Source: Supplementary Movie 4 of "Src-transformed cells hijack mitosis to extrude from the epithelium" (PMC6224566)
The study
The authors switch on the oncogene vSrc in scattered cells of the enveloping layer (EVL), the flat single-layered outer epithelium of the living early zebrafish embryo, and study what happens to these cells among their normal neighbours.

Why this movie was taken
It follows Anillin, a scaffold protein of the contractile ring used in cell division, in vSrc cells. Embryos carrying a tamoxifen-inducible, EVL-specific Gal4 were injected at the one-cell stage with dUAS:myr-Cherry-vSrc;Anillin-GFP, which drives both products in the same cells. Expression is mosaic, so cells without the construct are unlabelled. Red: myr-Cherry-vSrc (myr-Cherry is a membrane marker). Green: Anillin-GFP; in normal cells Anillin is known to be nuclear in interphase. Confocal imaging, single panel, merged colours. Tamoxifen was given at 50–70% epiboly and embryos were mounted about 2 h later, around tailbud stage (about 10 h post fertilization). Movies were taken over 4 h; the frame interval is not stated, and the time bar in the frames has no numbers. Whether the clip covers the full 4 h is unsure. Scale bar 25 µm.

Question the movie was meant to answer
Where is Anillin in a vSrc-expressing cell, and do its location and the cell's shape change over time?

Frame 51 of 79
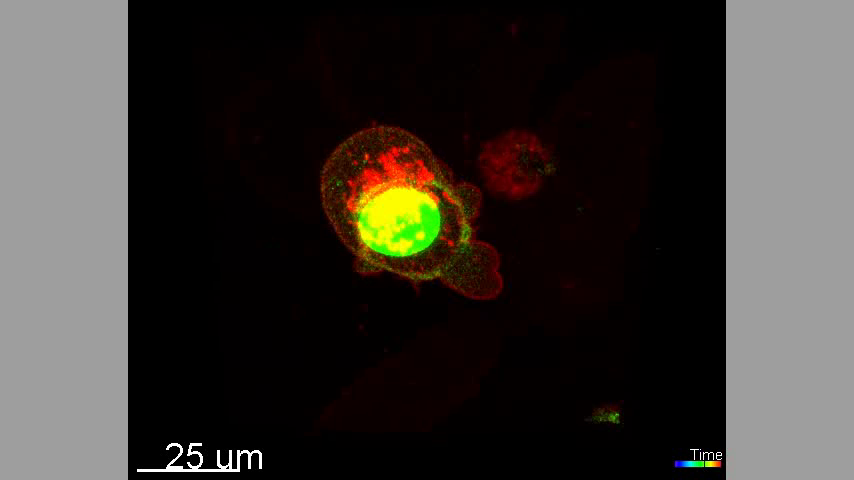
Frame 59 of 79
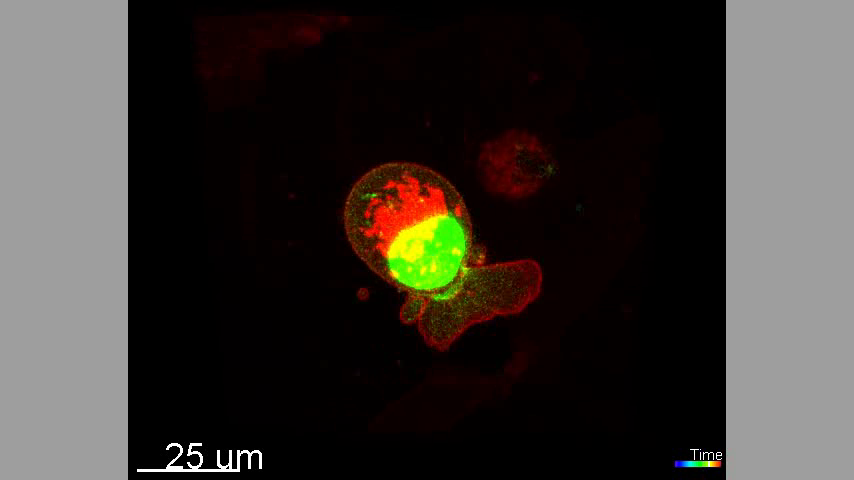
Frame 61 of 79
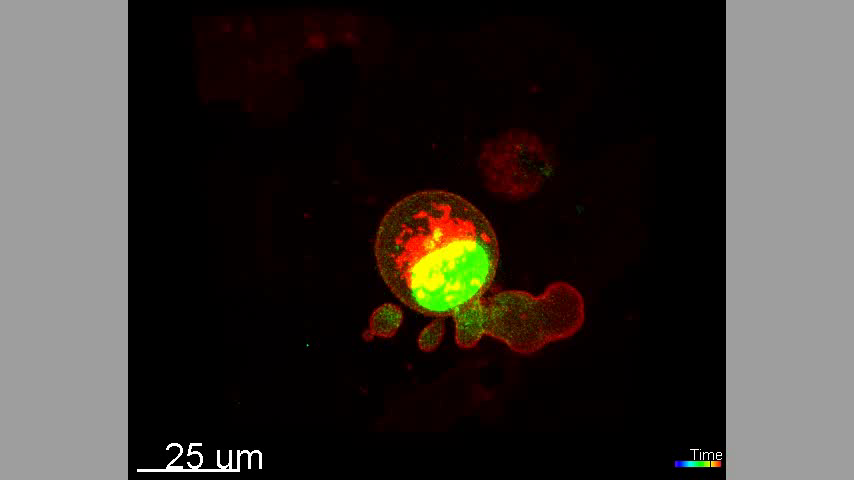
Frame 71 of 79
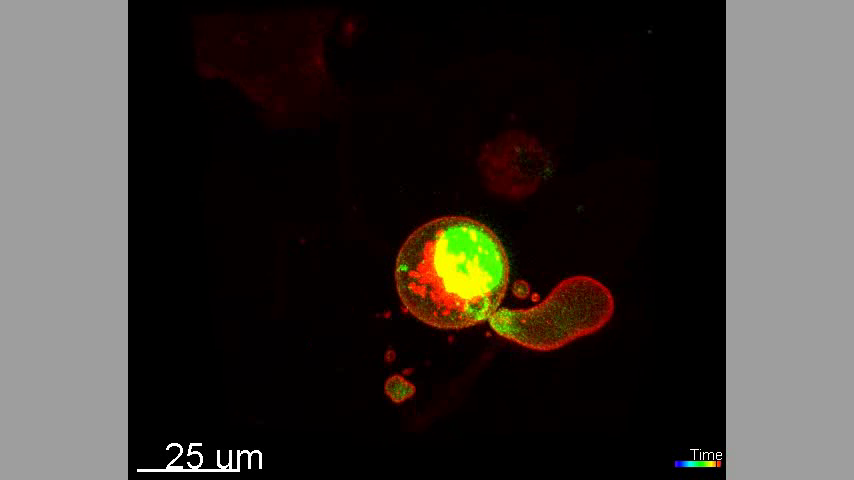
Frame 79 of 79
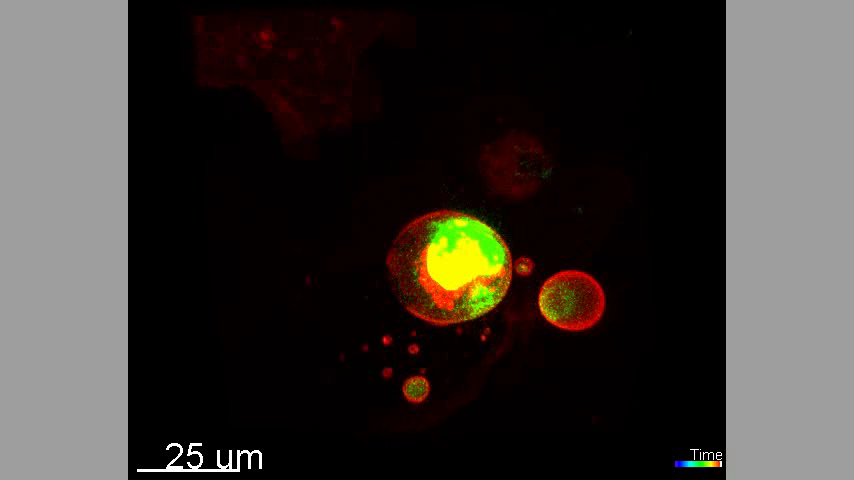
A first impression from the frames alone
The nucleus-vesicle axis inverts so that the vesicles face the neck just before it breaks. Seen: at frame 61 the nucleus sits by the neck and the vesicles lie far from it. The pair turns steadily in one direction, and by frames 74-76 the vesicles lie beside the neck and the nucleus is at the opposite side. The thread breaks by frame 79. Known: in dividing cells, recycling endosomes deliver membrane to the bridge before abscission, and centrosomes can reposition toward it. Inference: the turn may not be aimless spinning; it may place an endosome/Golgi/centrosome cluster at the neck for scission. It would also keep the nucleus out of the fragment. Coincidental rotation is the main alternative.

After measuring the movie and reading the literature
Cell contents turn before the neck snaps
In one of three fish skin cells that could be checked while a cancer gene drove them to split, the nucleus and its vesicles turned together by roughly 110–150 degrees while the connecting neck stayed almost in place, and the turn nearly stopped a few frames before the neck broke.

What could not be tested comes first: this cell has no marker for microtubules, actin, centrosome or endosomes, no depth series over time, and no experiment blocking rotation. Cause and purpose stay open. The repeat test went against generality: the turn occurs in 1 of 3 testable vSrc cells.

In that one cell, an Anillin ring pinches a large nucleated body from a small fragment. Between frames 63 and 75 the nucleus moves from -49° to +63° around the body centre, and the vesicle-nucleus axis turns 133°, almost linearly. Before and after, the axis moves by 5° or less, though cross-correlation still finds 2.5–11° of creep over frames 75–78. The thread survives to frame 78 and is gone at 79. Vesicles end 30–45° from the neck, so 'inverts' overstates it. A neighbouring dead cell does not turn.

What turns is informative. Interior signal rotates 122–142° in total, the cortical band about 30°. With the neck sector removed, the interior moves 8–9° per frame, while red cortical texture matches best at 0°. That cortical match is weak, fixed image patterns would favour it too, and green cortex is uninformative; rolling of the whole body is therefore unlikely, not excluded. The Anillin patch stays beside the neck. The picture is contents turning as one mass past the neck, not delivery of vesicles to it.

Nothing shows a role in scission. In Movie 5 the extruding cell has its nucleus roughly opposite the shed threads from the start, wavers by 30–45°, and its vesicle mass points only loosely to them. In Movie 8 the right-hand cell changes by 22° over frames 58–70. Both shed fragments without this turn. Nor is the turn needed to keep the nucleus out of the fragment, since it already lay in the body. I favour off-axis mechanical or cortical force, untested; the lack of measurable cortical flow counts somewhat against it.

Fig. 2c prints this cell in both states and Fig. 2f measures ring tilt, but Figs 1–4, Supplementary Figs 3–4 and keyword searches of text, supplement and reviews reveal no comment on rotation. The '-0:16' panel looks like frame 61, at odds with even frame spacing, so speed is uncertain. The nearest opened paper describes actin-dependent, hours-long nuclear and cytoplasmic rotation in isolated Caco-2 cells. What is left as new is one brief turn in one extruding cell.

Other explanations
1. Whole body rolling or swivelling past the neck, about 17%. For: round body just out of the layer; xz panels put the fragment below and to the side. Against: red cortex away from the neck peaks at 0° per frame versus 8–9° inside; neck does not wind. The cortical correlation is weak and fixed compression or circle-fit patterns also favour 0°, so it is not excluded.
2. Purposeful placement of an endosome/Golgi/centrosome cluster for scission (first reader), about 5%. For: vesicles end on the neck side and turning slows before severing; Rab11 endosomes and a centrosome move to the bridge in zebrafish divisions (PMC8933627). Against: nucleus turns with everything; no organelle marker; vesicles stop 30–45° off; 0 of 2 other cells turn.
3. Microtubule/dynein nuclear rotation, about 12%, untested; Dcx-GFP in Supplementary Fig. 4D is in other cells.
4. Chiral actomyosin rotation as in isolated Caco-2 cells, about 15%, overlapping with the favoured view. Against: there it is clockwise, lasts hours, and the dorsal membrane rotates too; here it is counterclockwise in the image, brief, and the cortex appears not to follow.
5. Keeping the nucleus out of the fragment, under 5%: it was already in the large body before f61.
6. Drift or splice, under 3%.

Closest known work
Nearest opened: PMC12387757 (eLife 2025, passages read). Same: nucleus and cytoplasm turn together in epithelial (Caco-2) cells; actin needed. Differs: isolated spread cells, clockwise, about 50°/h for hours, dorsal membrane turns too. It also cites chiral nuclear rotation in zebrafish melanophores. What is left as new: one brief turn in an extruding cell during neck constriction, in vivo.
PMC6224566 (source, opened): same cell, ring tilting, midbody-like remnant; rotation not described.
PMC8933627 (passages read): oldest centrosome with Rab11 endosomes moves to the bridge before abscission, including cells dividing in epiboly. Differs: true division, identified organelles, no whole-content turn in passages read.
PMC8664939 (passages read): KRas cells pinch off the apex, nucleus stays beneath the ring; no rotation in passages read.
PMC6803361, PMC4269833 (abstract only): rotational or chiral cortical flow in C. elegans embryos. PMC2893098 (abstract only): centriole movement in cytokinesis.

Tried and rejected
First body segmentation merged body and fragment, replaced by circle fitting. Automatic neck angle is noisy (-30 to -71°), its f79 value (+2°) is a detached bleb. Single-step cortex correlations are weak; a check pooled them without the neck sector: red supports a still cortex, green cannot decide. Neck widths are contaminated by fragment and blebs, used only qualitatively. Movie 5 cell: nucleus 74° (f53), 47° (f59–60), 78° (f69): a back-and-forth of about 30–45°, no sustained turn; nucleus already about 170° from the outer threads at f56, about 120–125° at f59–60. Its red mass lies about 55–85° from the threads at f56–61, so 'vesicles face the neck' is only loosely true there. Movie 8 right cell: vesicle-from-nucleus axis -121° (f58) to -99° (f70), a 22° change; nucleus 81–107°, vesicles -121 to -134° (f56 fit rejected, nucleus not found off-centre). First script failed for a missing library.

